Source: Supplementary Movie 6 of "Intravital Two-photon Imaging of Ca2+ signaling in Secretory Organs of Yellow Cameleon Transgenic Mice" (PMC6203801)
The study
The authors set up two-photon calcium imaging of secretory organs (pancreas, salivary gland, lacrimal gland), both isolated and in living mice carrying the genetically encoded calcium indicator Yellow Cameleon 3.60 (CAG-Cre x YC3.60-flox).

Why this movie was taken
It is the pancreas part of the intravital series. The pancreas of a urethane-anaesthetised mouse was exteriorised, held under a coverslip to limit breathing movement, and imaged with a 4x objective (830 nm excitation, about 1 frame per second). Bethanechol, a muscarinic agonist (1 mg/kg), was injected into the jugular vein; the injection time is not marked in the frames supplied. Single panel. Pseudo-colour shows the YFP/CFP FRET ratio, which rises with intracellular calcium: blue is low and red is high (colour bar from 0.6 to just above 1.6). A clock is printed at lower left, reading 1 min 18 s in the first frame; it is hard to read in the last. No scale bar.

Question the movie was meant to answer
Does the FRET ratio in the pancreas of a living mouse change after intravenous bethanechol, and if so, when, where and for how long?

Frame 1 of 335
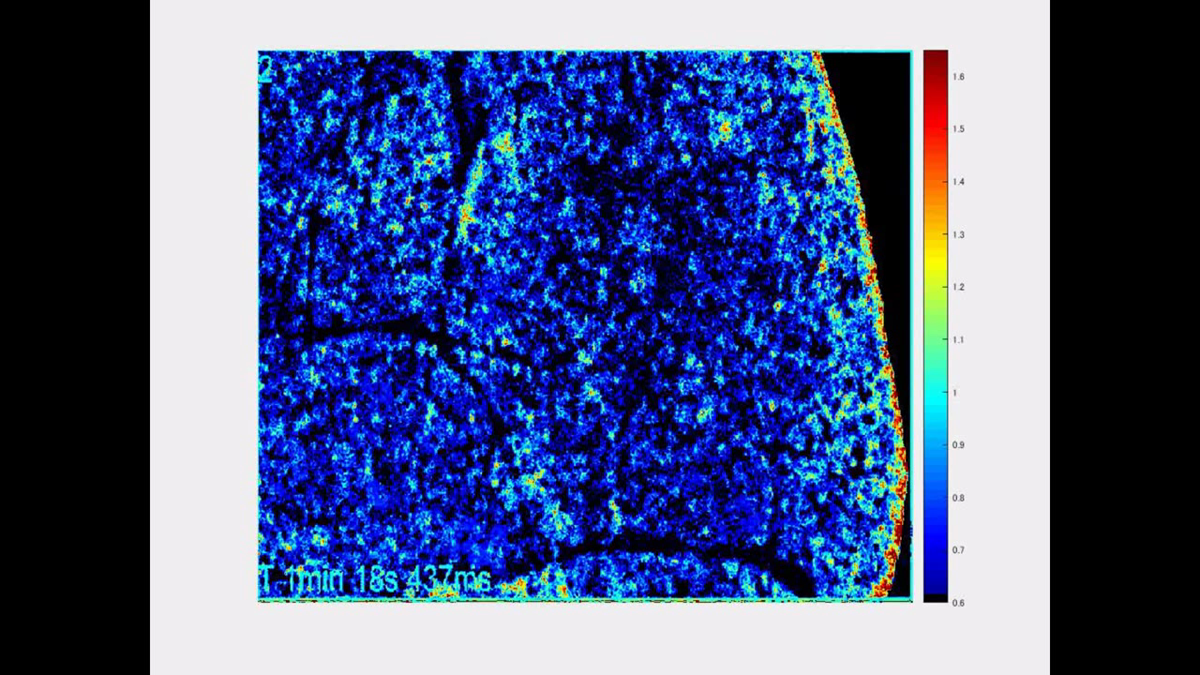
The exocrine pancreas of a living mouse is mostly at a low calcium level here, with YC3.60 ratios of roughly 0.6 to 0.9 across most of the parenchyma. Acinar cells make up most of the gland; they cluster into acini and lobules that drain enzyme-rich fluid into ducts. The dark, branching bands are probably the connective-tissue clefts and vessels between lobules, where there is little indicator signal. Expression is driven broadly, so ducts, stroma and islets may also contribute, and at this magnification single cells cannot be assigned reliably.

In acinar cells, vagal acetylcholine normally acts on muscarinic receptors, mainly M3 and M1. Gq and phospholipase C then generate IP3, which releases calcium from the endoplasmic reticulum, and store-operated entry sustains the rise. Calcium triggers zymogen granule exocytosis and opens apical chloride channels that drive fluid secretion. Bethanechol, which resists cholinesterase, should engage this pathway through the blood supply.

Scattered patches already reach about 1 to 1.3, which could be spontaneous activity, residual nervous or hormonal drive, or noise in dim pixels. The high ratio along the organ's free margin is suspect, since weak signal and movement distort ratios there. With injection time unmarked, I take this as a provisional baseline.

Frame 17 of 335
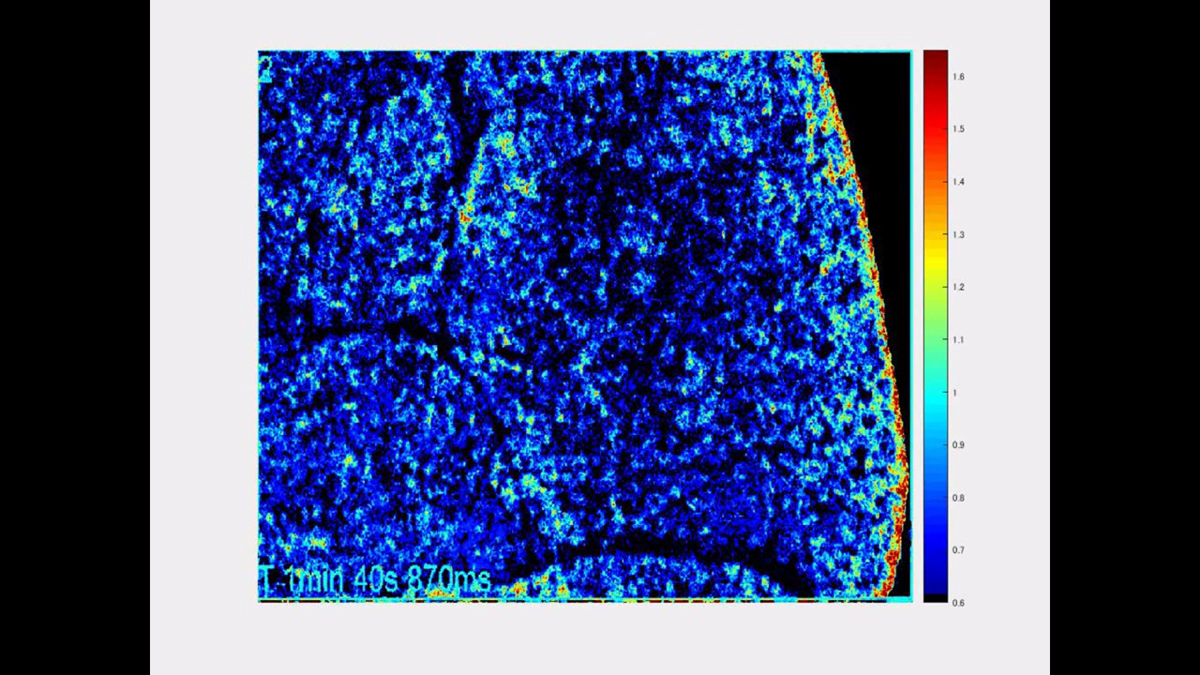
The pancreas stays at its low calcium level, with no gland-wide muscarinic response yet. By 1 min 40 s most of the parenchyma still reads about 0.6 to 0.9, so either bethanechol has not reached the acini or it has not yet triggered enough calcium release to register at this scale.

One small patch in the upper parenchyma, toward the free margin, holds about 1.2 through 1 min 29 s and then falls to about 1. This could be a cluster of acinar cells ending a spontaneous calcium elevation, since gap junctions let neighbouring acinar cells share signals. Spontaneous acinar oscillations have been recorded in anaesthetised mice, where circulating CCK rather than vagal acetylcholine drives them (PMC10952723). The surrounding tissue stays in place, so sideways movement did not remove the patch, though other small spots flicker similarly. The raised strip beside the upper cleft persists, which fits a stable tissue or optical difference better than a brief transient.

The clock advances in steps of about 11 s, so brief calcium spikes could come and go unseen between images.

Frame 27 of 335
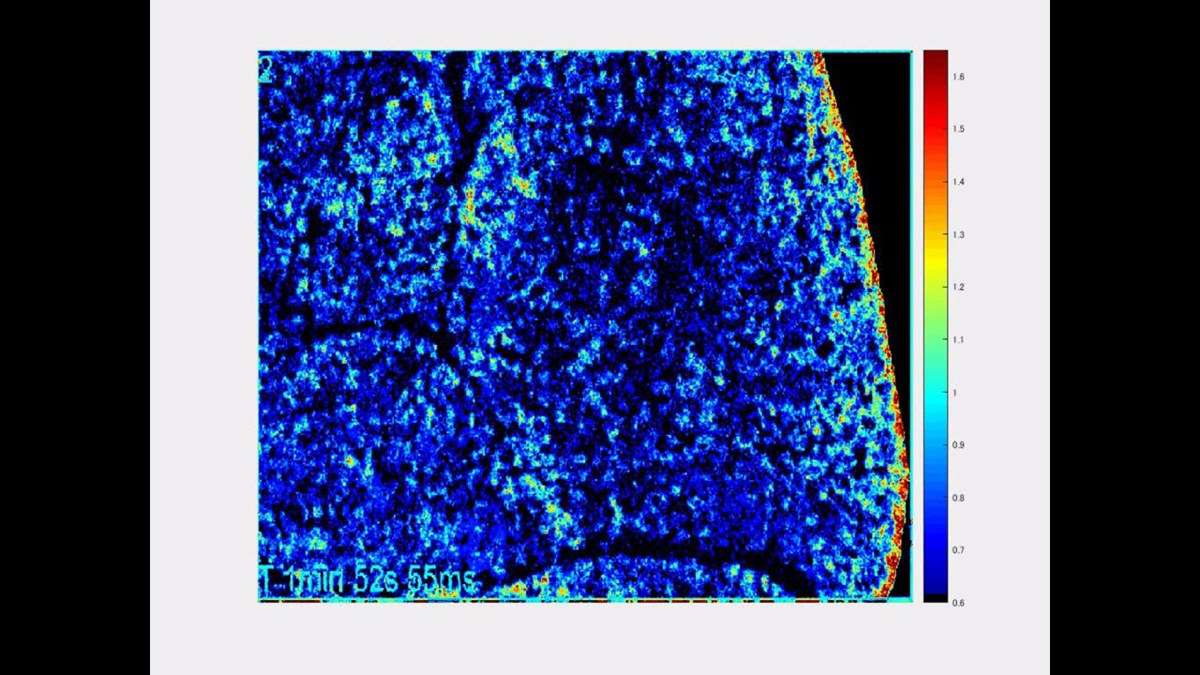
The pancreas is still at its resting calcium level at 1 min 52 s, with most of the parenchyma near 0.6 to 0.9 and no coordinated muscarinic rise. In resting acinar cells, SERCA pumps return calcium to the endoplasmic reticulum and plasma-membrane pumps extrude it, typically holding the cytosol near 100 nM. That is below the roughly 250 nM affinity reported for YC3.60 (PMC4243560), so a low ratio is expected.

The raised tissue beside the upper cleft looks slightly broader because a spot on its central side has climbed over two time points from about 1 to 1.2, while nearby spots fade and a strand above the lower cleft keeps its ratio of about 1 to 1.2. The tissue pattern does not shift sideways, so these small opposite changes are either independent activity in a few acini or noise in the ratio. Bethanechol delivered through the blood should recruit many lobules within seconds of one another, and that is not seen. Either the drug has not arrived, or any early response is too small to resolve here.

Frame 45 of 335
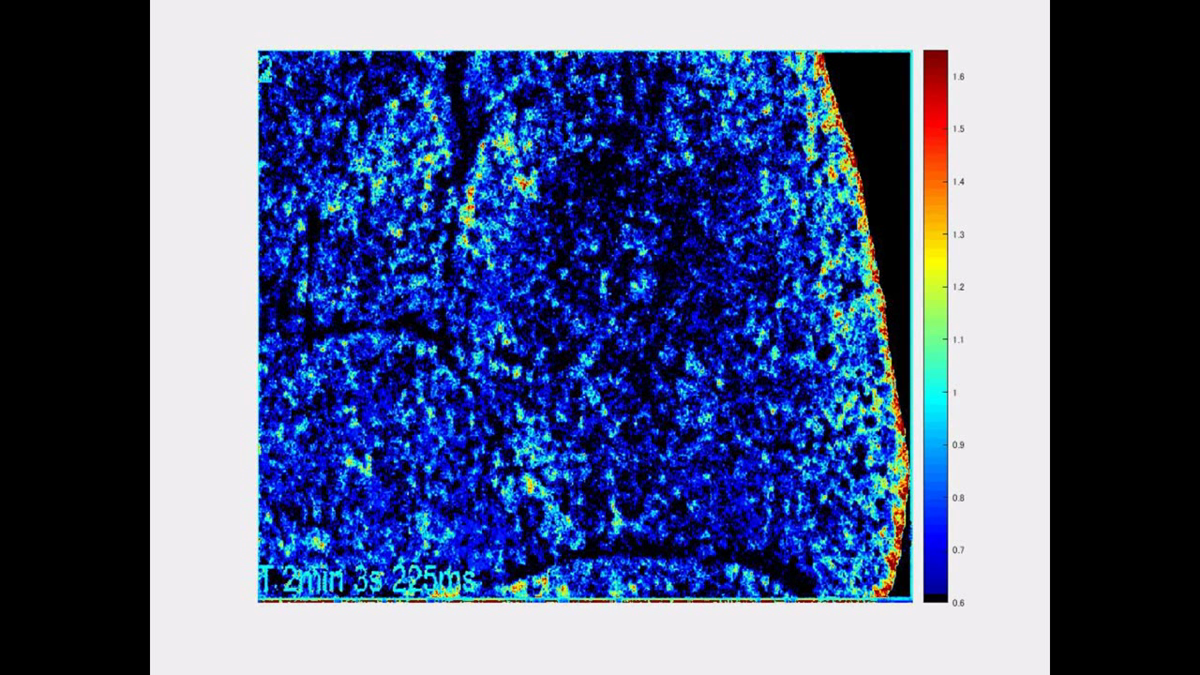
The pancreas remains unstimulated at 2 min 3 s: most of the parenchyma still reads about 0.6 to 0.9, and no lobule or group of lobules has risen together. The spot beside the upper strip climbs again, to about 1.4, its third rise in a row, without recruiting its neighbours. A few acinar cells could be having a spontaneous calcium elevation there, since the tissue around it does not move. Other small differences, such as a slightly broader strand above the lower cleft, are no larger than the usual change from one image to the next.

The strip beside the upper cleft has now stayed raised for about 45 s. In isolated acini, acetylcholine typically evokes rapid calcium oscillations on a raised baseline, and CCK slower spikes that fall back between peaks (PMC10952723), so steadiness alone does not exclude activity. A fixed tissue or optical difference is still the simpler reading before the drug. It gives a usable baseline: a real bethanechol response should exceed these differences and spread across lobules.

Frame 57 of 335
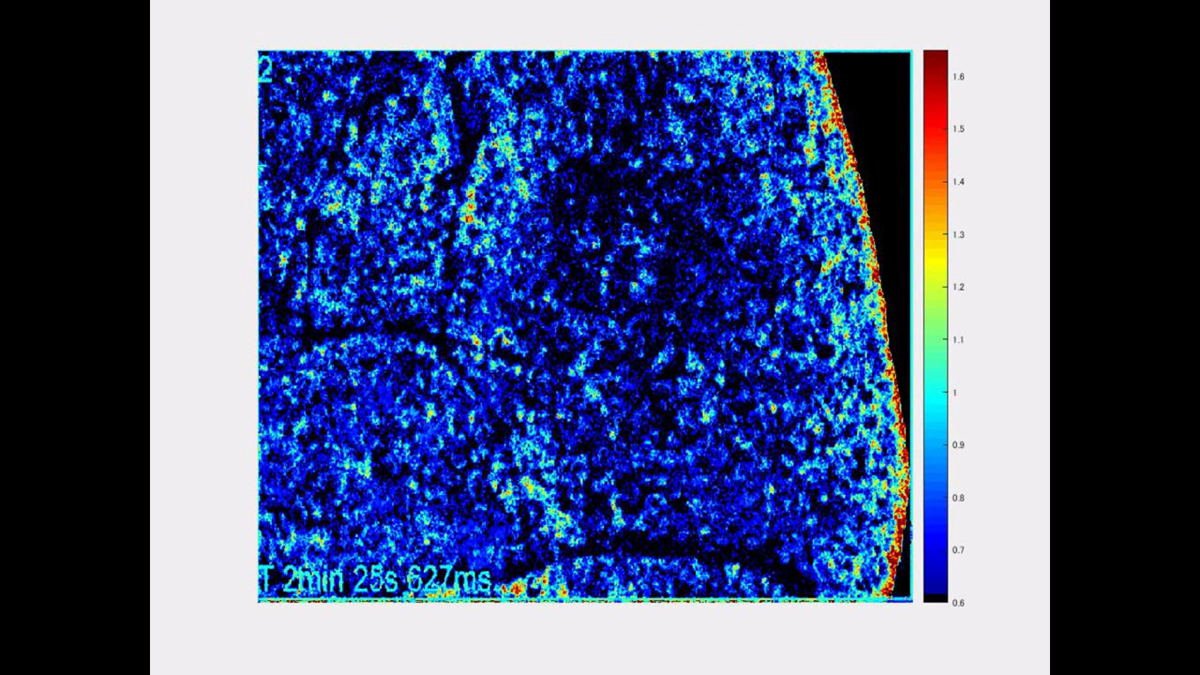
The pancreas still shows no muscarinic response at 2 min 25 s: most of the parenchyma stays near 0.6 to 0.9, and the central region remains among the lowest. A tiny spot just above the lower cleft reaches about 1.3 at 2 min 14 s and is back near 1.1 in the next image, and the spot beside the upper strip has dropped from about 1.4 to 1.1. A few acinar cells could have released stored calcium and then cleared it with SERCA and plasma-membrane pumps, but at one image every 11 s such small events are hard to separate from noise.

The lower end of the nearby strand and a few spots where the clefts meet read slightly higher, about 1.1 to 1.3. The tissue itself holds its position, so sideways movement is not producing these spots. Bethanechol acting through the circulation should not be confined to such isolated sites, so this interval still serves as baseline.

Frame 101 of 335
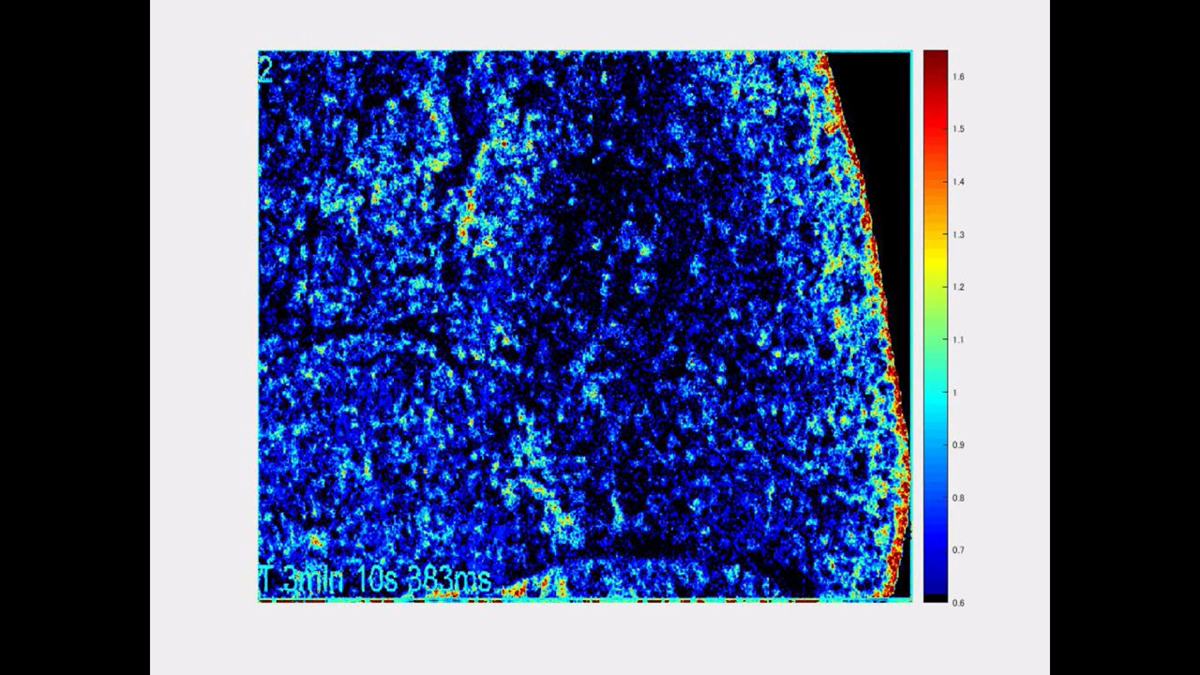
The pancreas still shows no gland-wide calcium rise at 3 min 10 s: most of the parenchyma remains near 0.6 to 0.9, and the central region reads slightly lower than it did at 2 min 25 s. Muscarinic release of stored calcium should raise the ratio, so this small central fall is not the expected bethanechol response. A slight change in focal depth, or weaker YFP signal through bleaching, could lower the ratio without any change in calcium.

The strip beside the upper cleft rises at its lower end over the last two time points, with spots near 1.3 to 1.4. Local acinar activity is possible, but the rise stays within a structure that was already high and does not spread to neighbouring lobules. The strand above the lower cleft also persists, supporting fixed tissue differences. Either bethanechol has not yet reached the acini, or its effect is still below what this view can resolve.

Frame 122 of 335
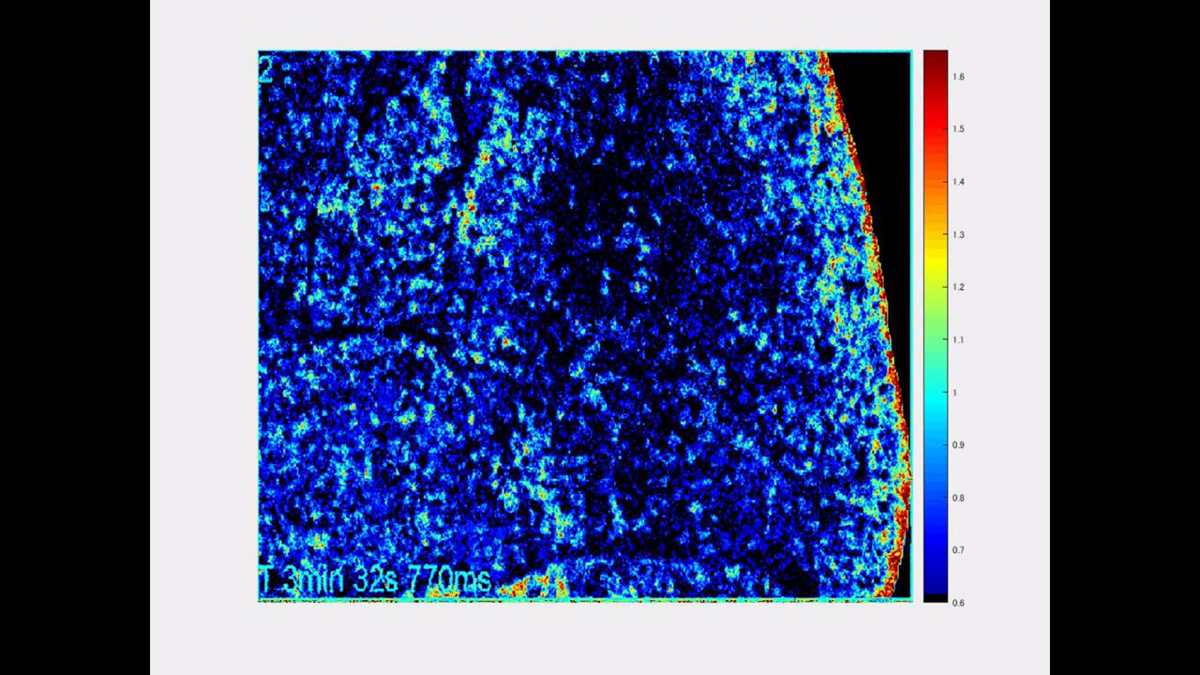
The pancreas remains at its resting calcium level through 3 min 32 s, with most of the parenchyma still near 0.6 to 0.9 and no coordinated muscarinic rise. The central region stays low and hardly changes, which leaves a slow focal drift or bleaching both possible as causes of its earlier dip.

The lower end of the strip beside the upper cleft drops back slightly at 3 min 21 s and recovers at 3 min 32 s, while a spot higher on the strip's central side jumps to about 1.3 and then eases. Small groups of acinar cells could be releasing and clearing calcium out of step, but changes of this size also arise from noise. The tissue does not move sideways between these images, so movement is not needed to explain them. The strand above the lower cleft changes its bright spots while keeping its overall shape, again pointing to a fixed structure with noisy ratios. Nothing yet spreads between lobules as blood-borne bethanechol should, so either the drug has not arrived or its effect remains unresolved here.

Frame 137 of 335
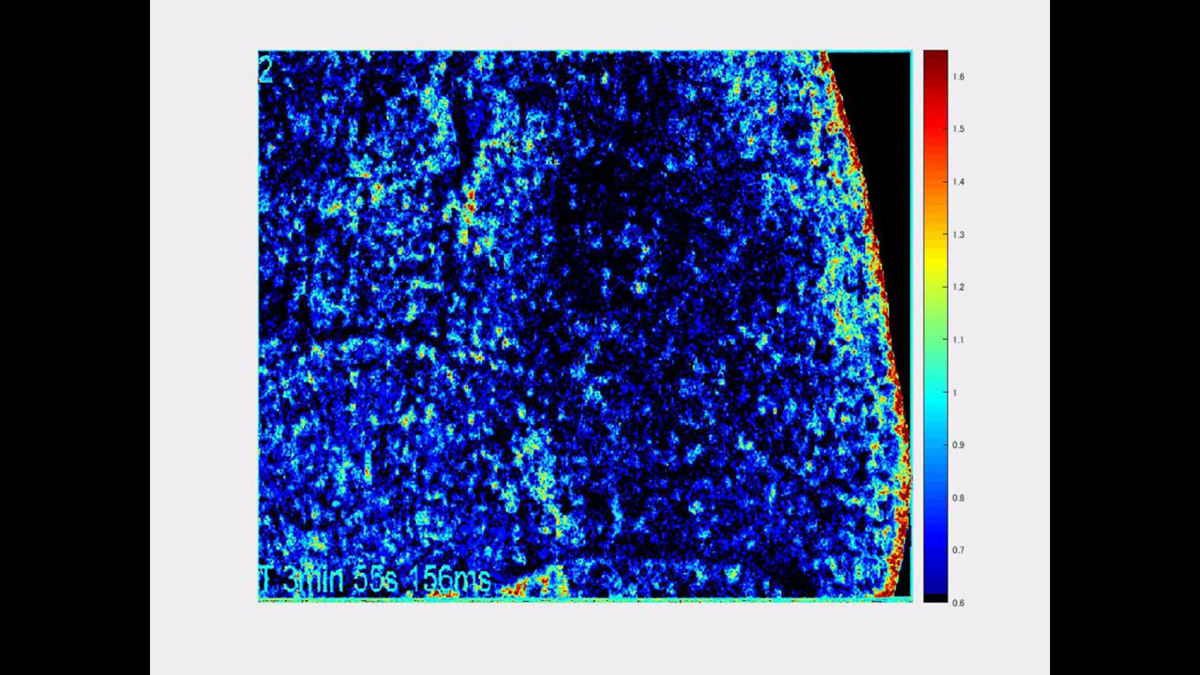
The pancreas shows no clear calcium response through 3 min 55 s, and most of the parenchyma still reads about 0.6 to 0.9. The few raised spots within the low central region keep nearly the same positions through 3 min 43 s and 3 min 55 s, which fits fixed tissue differences better than acinar cells spiking independently, although sampling every 11 s could miss oscillations.

The central region reads slightly lower again, while the strand above the lower cleft looks a little more filled in at about 1 to 1.2. These small opposite changes still favour a shift in focal depth, with bleaching a possible contributor to the central fall.

A mouse's blood circulates within several seconds, so bethanechol given intravenously early in this recording should have reached the acini by now. The long quiet period therefore suggests that the injection has probably not yet been given, or was given only very recently, though a weak response could be hidden by noise.

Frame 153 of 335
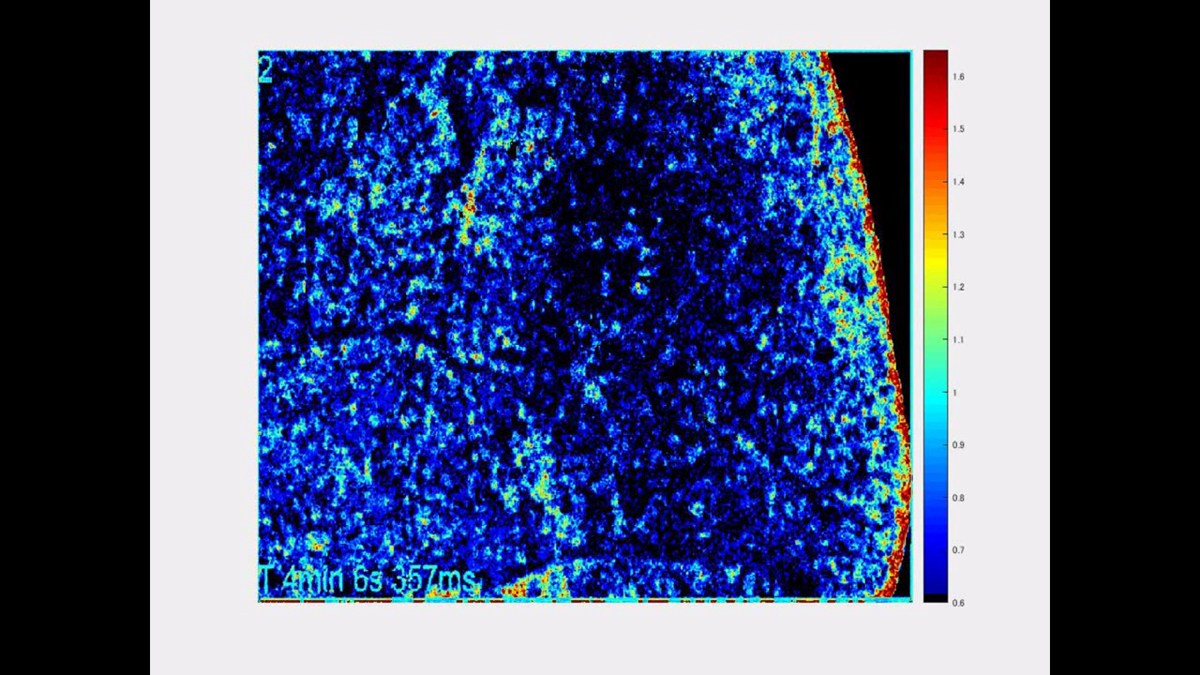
The pancreas still shows no coordinated muscarinic response at 4 min 6 s: most of the parenchyma stays near 0.6 to 0.9, and no whole lobule rises. The small cluster of raised spots in the central region keeps its place and its level, peaking at about 1 to 1.1, as it did at 3 min 55 s. Acinar cells oscillating independently would be expected to change from image to image, so this steadiness again fits a fixed tissue difference, although 11 s sampling could hide oscillations.

Tissue just inside the free margin has crept upward over the baseline while the central region has crept down. Blood-borne bethanechol should raise both, so opposite slow trends point to a gradual change in depth or tilt of the gland, with bleaching a possible contributor in the centre. The strip beside the upper cleft and the strand above the lower cleft barely change. This single time point therefore extends the baseline; a true onset should build and spread across lobules in the next images.

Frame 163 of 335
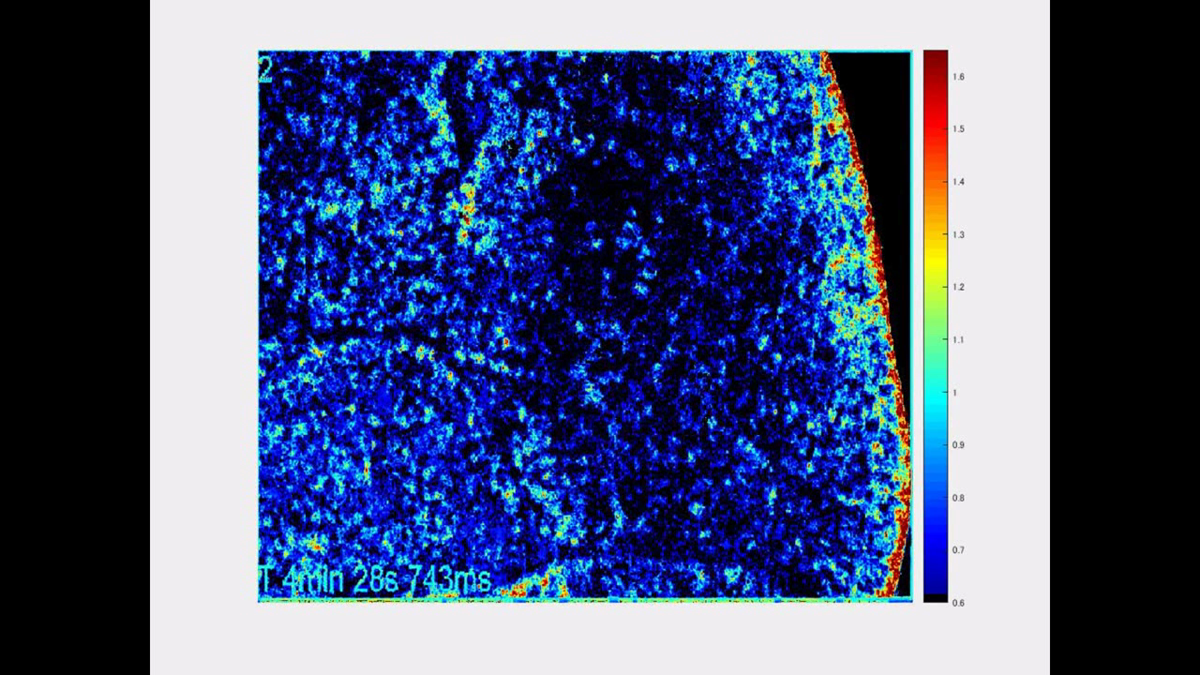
The pancreas still shows no coordinated muscarinic calcium response at 4 min 28 s. The small central cluster dims slightly at 4 min 17 s, from about 1 to 0.9, and stays dim, while the patches inside the free margin do not spread inward. Acinar cells recruited by bethanechol should instead rise in many lobules.

The strand above the lower cleft also dims slightly and looks more broken up at 4 min 28 s. Falling calcium in a few acini is possible, but falls this small are within the usual variation between images, and the tissue has not moved sideways.

One tiny spot near the end of the curved cleft reaches about 1.3 to 1.4 at 4 min 17 s and stays high at 4 min 28 s. A few active cells could cause this, but without spread it is not evidence of drug action. The gland is probably still unstimulated.

